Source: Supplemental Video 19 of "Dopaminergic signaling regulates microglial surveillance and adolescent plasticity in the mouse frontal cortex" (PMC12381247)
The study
The authors film microglia through a chronic cranial window over frontal area M2 in awake, head-fixed mice, and test how they behave when dopamine axons from the midbrain (VTA) are activated.

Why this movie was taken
It belongs to the tests of the purinergic receptor P2RY12, which in the brain is found only on microglia. An adolescent Cx3cr1-GFP x Th-Cre mouse, with ChR2-tdTomato virus injected in the VTA, received the P2RY12 blocker clopidogrel ("Clo", 50 mg/kg i.p.) 2 h before imaging. Blue light pulses were given over M2 once a minute for 10 min ("Stim"). Single greyscale panel: GFP-labelled microglia; axons are not shown. Nine frames, 10 min apart, labelled 10 to 90 min, counted from the start of stimulation, so the film covers the period after it. Each frame is a maximum projection, probably 30 µm deep; scale bar probably 20 µm (both as in companion movies).

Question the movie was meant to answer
With P2RY12 blocked, what do microglial processes do in the 80 min after dopamine-axon stimulation?

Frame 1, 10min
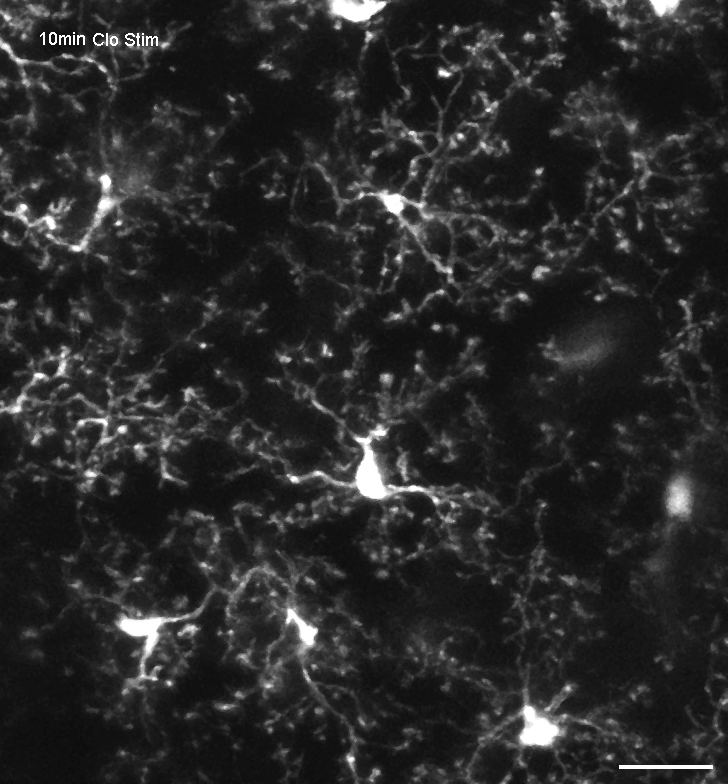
These microglia, the resident immune cells of the frontal cortex, divide the tissue into neighbouring territories. Each small soma sends out a few primary processes that split into fine, motile branches. GFP fills the cytoplasm, so it reports cell shape but not P2RY12 activity, and the unlabelled spaces between arbors hold neurons, axons and vessels.

In other work, microglia extend and retract these branches constantly. Baseline surveillance depends largely on the potassium channel THIK-1, whereas blocking P2RY12 stops processes steering toward ATP but leaves surveillance intact (PMC5783715). P2RY12 is a Gi-coupled receptor for ADP, which forms from released ATP. Active dopamine axons could recruit processes this way, directly or through neighbouring cells. Clopidogrel's active metabolite blocks P2RY12 irreversibly, so the test is whether the arbors still respond. Given systemically, the drug also hits platelets, and its metabolite normally crosses the blood-brain barrier poorly (PMC10380815), so block of cortical microglia is assumed here rather than shown.

At the end of stimulation, the cells look ramified and homeostatic: the central microglion has a compact soma, several long primary processes and finely branched ends, some with bulbous tips. No arbor has collapsed into an amoeboid form, and processes do not converge on a single focus as they would around an injury. Without a prestimulation frame, this is a reference point rather than evidence that the cells failed to respond.

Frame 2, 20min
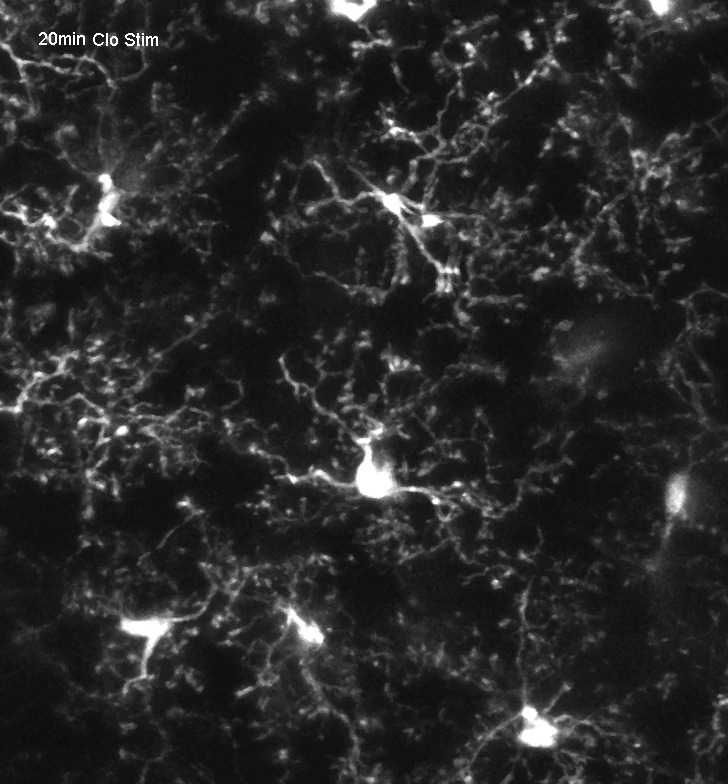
With clopidogrel on board, the microglia keep remodelling their fine branches on a scaffold that mostly holds. Roughly half of the area covered by labelled processes is lost and a similar amount is gained within 10 min, although brain motion and depth shifts inflate both figures. The central microglion's process toward the upper left now continues into a distinct, hooked branch where there were only faint fragments, while other twigs nearby have faded or been replaced. Actin-driven extension and retraction probably produces this turnover, over more stable, microtubule-supported trunks. The arbors are clearly not frozen, which fits surveillance that does not require P2RY12.

One larger process does change: the lower-right cell's long ascending process, traceable for about 30 µm at 10 min, now ends in a brighter stretch about 23 µm from its soma. It may be retracting from the tip, or its far end may have left the imaged depth.

Gains and losses are balanced and share no direction, so there is no clear recruitment yet. The upper-left, upper and central somata all bulge on the same side, and the upper cell's lower process has comb-like, repeated tips; both patterns fit brain motion better than real shape change.

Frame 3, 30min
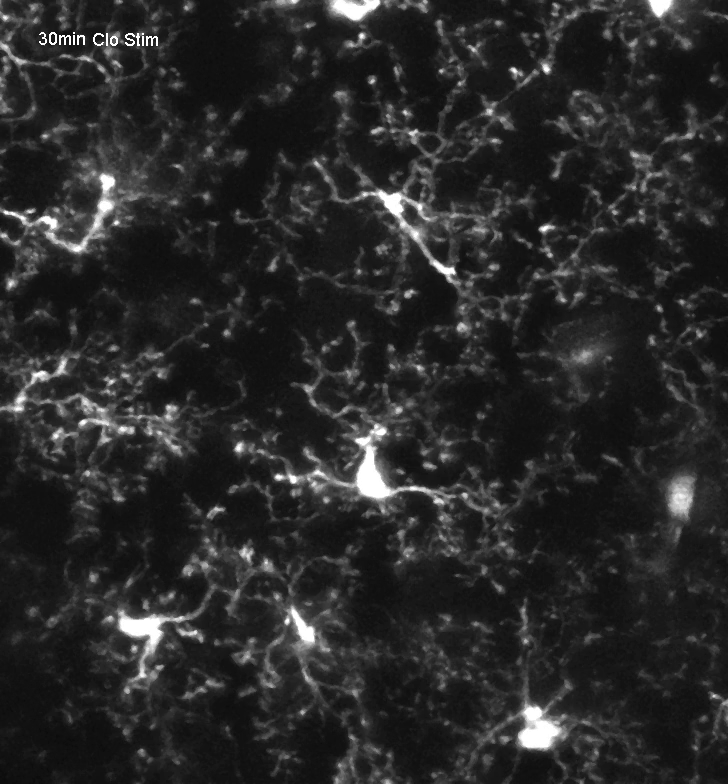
Twenty minutes after the light pulses end, the microglia are still surveying by swapping branches rather than growing toward a target. The central microglion's upper-left process has lost its hooked tip, while a side branch that was faint at 20 min is now a clear, upward-running fork. Its left-hand process keeps its course but shows a new side twig, and the long, thin process above the lower-left cell has broken up or left the imaged depth. Ten minutes is enough for this: in other work, directed tips in awake mouse cortex move at about 1.6 µm per minute (PMC6513965).

The small neighbouring cell shows more distinct branches above and below its soma, probably growth plus a slightly different focal depth. The lower-left cell's arched branch now runs, in projection, right up to the neighbour's ascending process, so the two arbors meet at their border. These gains share no direction with those of other cells, so coordinated recruitment is still not evident.

The upper cell's extra swelling and comb-like tips have vanished, leaving a single smooth, thick process, which supports brain motion over real structure. The central soma is tapered again, as expected if its bulge was motion too.

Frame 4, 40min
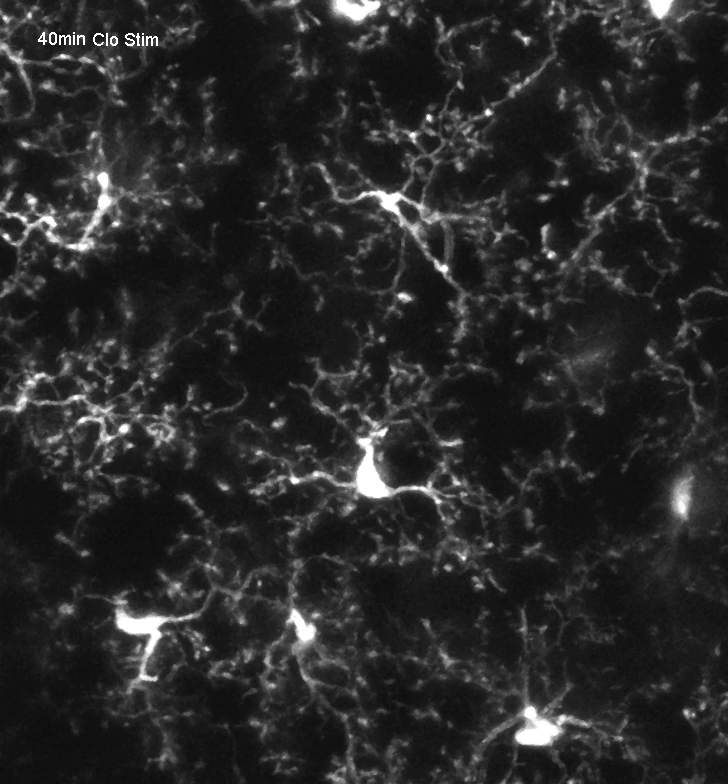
Thirty minutes after stimulation ended, the microglia are still redistributing branches within their own territories. The central microglion has lost the tall upper arm of the fork that stood out at 30 min, leaving a lower, webbed crown whose crossbar persists, while finer branches have become distinct to the right of its soma. On its left, the bulbous tips have given way to thinner, divided twigs. The lower-left cell now shows a thin process leaving the far side of its soma, while the end of its arch has faded back to a few micrometres short of the small neighbour's ascending process. Gain and loss within one arbor suggest local actin assembly and disassembly, probably within a limited pool of membrane and cytoskeleton.

The clearer branches at the right may not all be growth: several long processes sharpen together there, so a small depth or motion change could contribute. Most trunks and all somata hold their places, and tips still do not gather on a shared target. Surveillance therefore persists with the blocker on board, but without a prestimulation or drug-free comparison, a modest change in total process area cannot be excluded.

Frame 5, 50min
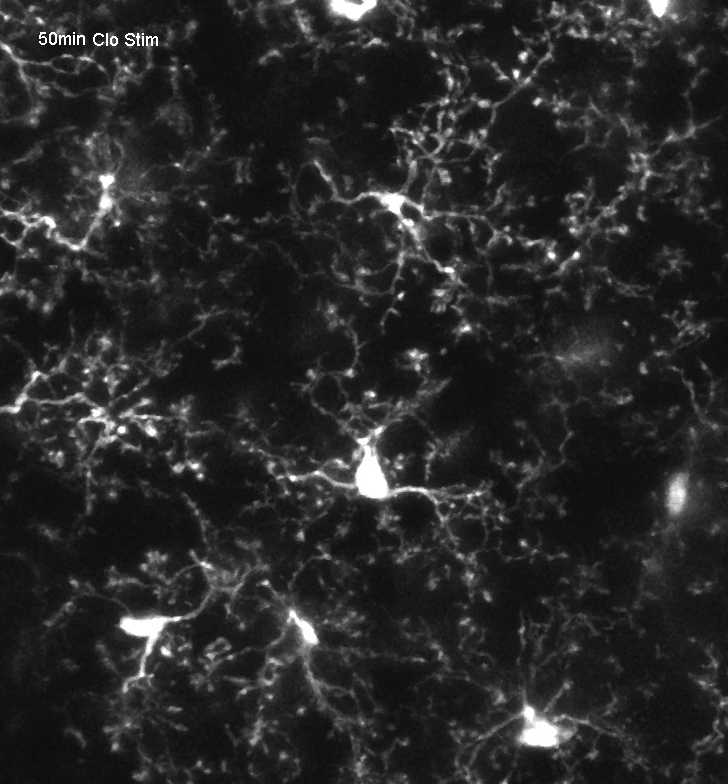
Forty minutes after the light pulses ended, the microglia are still rebuilding their outer arbors, and some larger processes are thinning as well. The upper cell's thick descending trunk, uniform at 40 min, is now a stout stub that narrows abruptly to a thin strand before a brighter stretch further out; its signal along the middle is down by about 30%. The lower-right cell's ascending process now reaches about 16 µm from its soma, down from about 20 µm. Tip retraction and thinning of the trunk would explain these, but a tilt or slight depth change could mimic them.

The small neighbour has lost its straight ascending process; a knob-tipped branch angled toward the lower-left cell is now distinct, while its thin, curved branch remains. The lower-left cell's arch keeps its reach but carries a webbed patch, and clustered, bulbous endings have become distinct above its soma. The border is thus being changed mainly from the neighbour's side, probably by contact-sensitive retraction and actin-driven regrowth.

The central microglion's crossbar is now closed into a loop by an inner strand, with the arm at its end still rising, while a branch to the right of its crown has gone. These changes point in different directions, so there is still no evident shared recruitment.

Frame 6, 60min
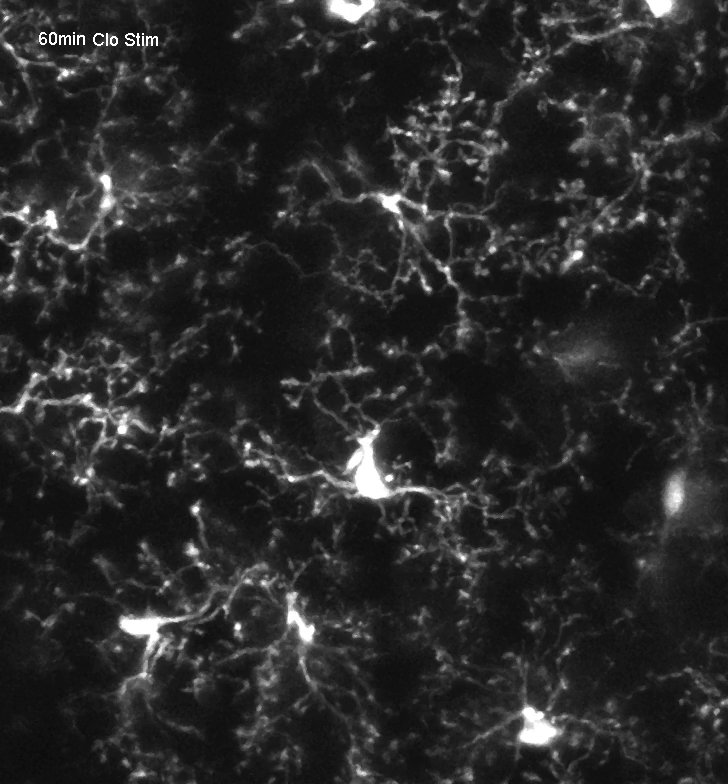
Fifty minutes after stimulation ended, the microglia are still replacing distal branches, with no sign of a common target. The central microglion's crossbar has thickened into a flat top with blunt tips at both ends, and the arm rising from it persists but now bends over to form a second loop above. Its right-hand branches have thinned, while its left process ends in distinct bulbs. The upper cell's longest descending twig has shortened, and its main descending trunk is thinner and dimmer yet continuous further down, so this process has narrowed rather than been withdrawn. The lower-right cell's ascending process has shortened again, to a faint stretch of about 9 µm. Its steady loss from the tip looks like retraction, though a slow depth shift remains possible.

Where the lower-left cell meets its small neighbour, the webbed patch has gone and small bulbs at the end of the arch lie close to the neighbour's twigs; the knob-tipped branch is no longer distinct.

Both main processes of the lower-left cell carry parallel strands on the same side, which points to brain-motion duplicates rather than growth. The new lobe beside the central soma lies on the other side, so it is more likely to be a short, real process.

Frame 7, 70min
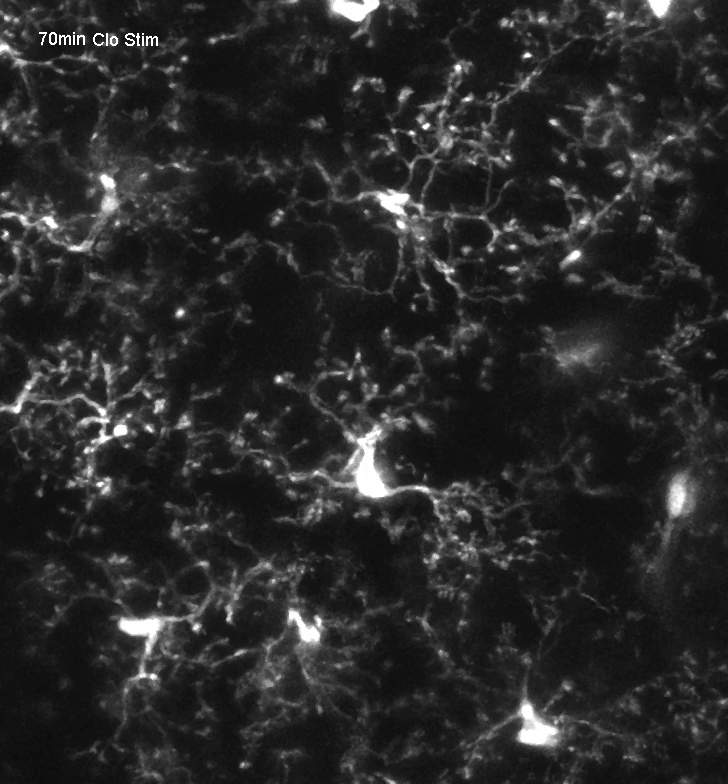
An hour after stimulation ended, the microglia still trade distal branches around fixed somata, with no common target. The central microglion has dismantled its flat-topped crown and the loop above it; a curved branch with one bulbous tip and a short upward arm remains. Its left process has lost its end bulbs but now trails a thinner branch outward, and the short process beside its soma is still there, now as a thin strand. The upper cell's descending branch no longer reaches as far down, while a sideways branch near its end is distinct, and its upper twigs carry clearer bulbs. Such bulbs could be pausing or contacting tips, though sharper focus may contribute.

The arbor to the left of the central microglion is shifting its coverage: twigs on the side facing the central cell continue to thin out, while bulb-tipped branches multiply below its hub. One cell can thus lose ground on one side as it gains on another, with no net growth.

The lower-left cell has lost its stalked bulb, and a branch off its arch now rings a dark space, perhaps an unlabelled cell body. Its parallel strands have become one, as expected for motion doubling. Local actin turnover remains the likeliest driver.

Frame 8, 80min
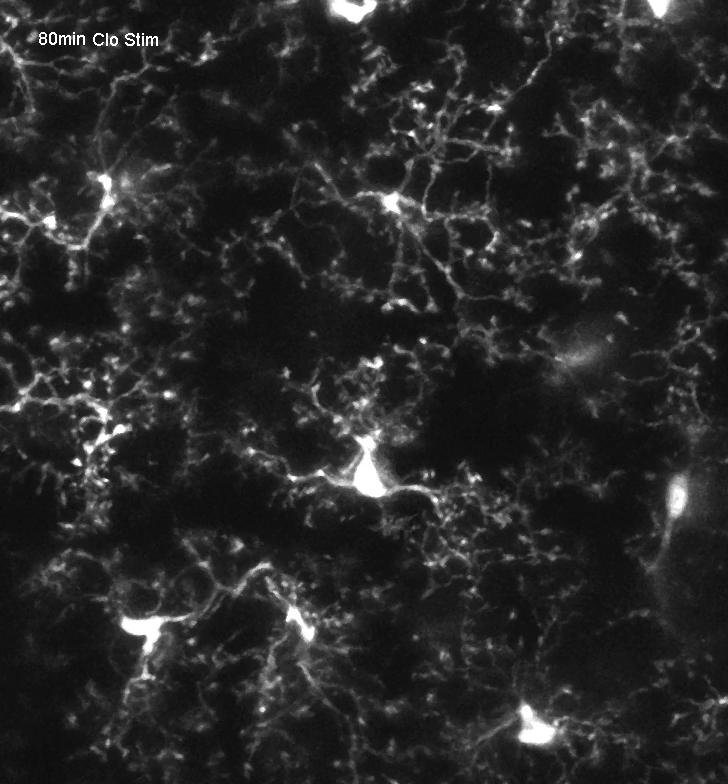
Seventy minutes after stimulation ended, the microglia are still rebuilding fine branches around fixed somata. The central microglion has filled its crown with a dense tuft of short twigs, capped by bright, blunt tips, while the curved branch there has lost its sideways arm and ends in a small fork. Its left process is now a single beaded line, and the strand beside its soma persists.

The lower-right cell's ascending process, once its longest, is no longer distinct, while its process toward the lower left remains. This ends a stepwise shortening over the film, most simply explained by retraction, but the bright core of that soma has also shrunk by about a quarter, so part of the loss may be depth. The arbor left of the central cell goes on thinning on the side facing that cell and filling in below its hub.

The lower-left cell's arch is thicker and more continuous, and its tip lies close to a process rising from the small neighbour, so the two arbors again meet at the same border. Branches still curve around the dark space, with a second such ring beside it; both probably skirt unlabelled cell bodies.

The upper cell has lost the long, looping branch below its soma as nearby tips became blunter. None of these exchanges shares a target.

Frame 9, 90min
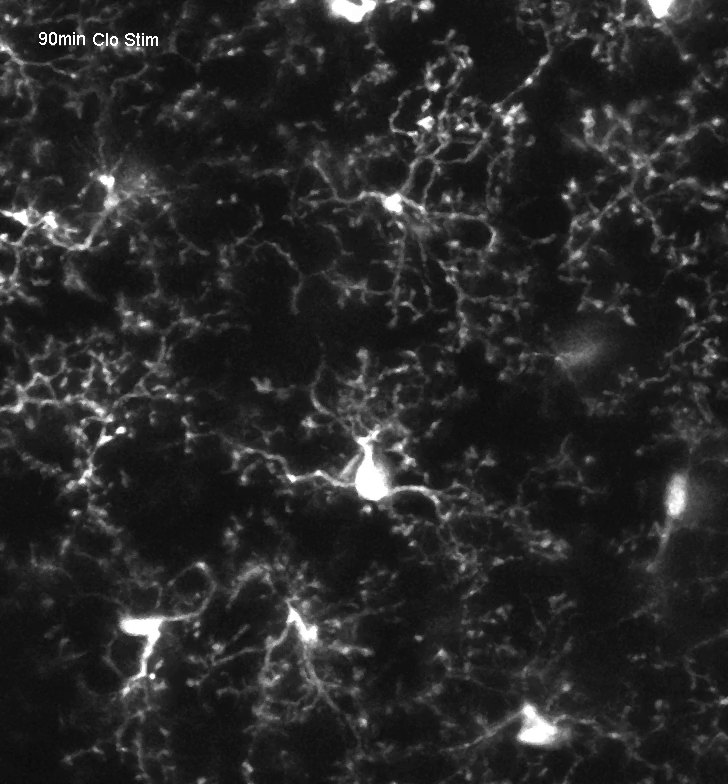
Eighty minutes after stimulation ended, the microglia are still exchanging fine branches around fixed somata. The central microglion's left process is more continuous and carries new side twigs, while its curved crown branch has replaced its small fork with a thin upward extension. The tuft beside it has lost its bright, blunt cap and opened into separate twigs. The arbor to its left has now withdrawn most of its twigs facing the central cell, leaving a dark gap between the two.

The lower-left cell's arch no longer runs continuously to its small neighbour; its near part now closes into a ring around the dark space, so the border contact at 80 min was also short-lived. The lower-left cell's descending branches have spread, whereas the upper cell has lost its blunt lower tips and shows a gap in its thinned descending trunk. The upper-left cell's ascending process has faded, but a depth shift could explain that and the gap.

Surveillance probably continues through local actin turnover despite clopidogrel, without visible shared recruitment. This is compatible with P2RY12 being needed for a dopamine-evoked response, but it would also fit a drug that barely reached the cells, or a response too small or diffuse to see. Only drug-free, prestimulation and receptor-block comparisons could separate these.

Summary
Cortical microglia survey tissue by keeping their somata in place while continually extending and retracting fine branches, probably through local actin turnover. At 10 min, as stimulation ended, the cells were ramified. In every 10-min step, roughly half of the area covered by labelled processes was lost and a similar amount gained (52 to 60% each way, inflated by motion and depth shifts), and total process area stayed within about 4%. The central microglion kept a curved stem, crossbar and rising arm until 60 to 70 min while smaller parts changed, then replaced them with a tuft of twigs at 80 min that opened by 90 min. The lower-left cell's arch met its small neighbour at 30 and 80 min, each time only briefly.

Some larger elements changed in one direction. The lower-right cell's ascending process shortened from about 30 µm to 23, 21, 20, 16 and 9 µm between 10 and 60 min and was not distinct by 80 min. The upper cell's thick descending trunk thinned and dimmed from 50 min but kept its course until a gap appeared at 90 min. The arbor left of the central cell lost most twigs facing that cell after 50 min while filling in below its hub. No cell became amoeboid, and processes never gathered on a common target.

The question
With P2RY12 presumably blocked, the microglia keep remodelling, with gains matching losses and no shared or sustained outgrowth over the 80 min after stimulation. The movie answers the question only partly. Drug-free companion films with stimulation, which the authors describe as showing increased surveillance, also show no single focus, a flat process area and similar turnover by the same measure. The lack of visible growth here therefore does not show that clopidogrel prevented a response. Average brightness hardly varies between frames, so the display may have been matched for intensity, and depth shifts, motion and overlap could hide a modest change. This film has no prestimulation frame or direct measure of receptor block, and clopidogrel's active metabolite normally enters the brain poorly (PMC10380815). Repeated measurements of process area in unprocessed stacks, against drug-free and unstimulated mice, would be needed.

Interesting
1. A main process may be dismantled within an hour: the lower-right cell's ascending process shortens step by step from its tip, with a brighter end at 20 to 50 min. True retraction is the simplest reading, but that soma's bright core also shrinks by about 30% by 90 min, which suggests some depth drift. Confidence is moderate. Full z-stacks with a structural reference would decide.

2. The arbor left of the central cell swaps territory: from 50 to 90 min, process coverage facing the central cell falls to about a quarter, while coverage below its hub roughly triples. A cell might relocate surveillance in this way at constant total size. Confidence in the change is moderate, and low in any cause. Imaging the local neurons' activity at the same time would test whether it follows demand.

3. The lower-left cell's branch encircles a dark space from 70 min and still does at 90 min, when the ring measures about 8 by 11 µm. That size fits a neuronal soma, perhaps being monitored, but the target is a guess. Neuronal labelling with calcium imaging would test this.

4. An elongated, smooth body at the right keeps its place. Its tail is visible at 20, 30 and 60 to 90 min, with short side twigs at 80 and 90 min. It could be a perivascular macrophage, many of which Cx3cr1-GFP also labels (PMC9712536), or a microglion partly outside the imaged depth, which the twigs favour slightly. Confidence is low. A vessel dye with CD206 and P2RY12 staining would distinguish them.

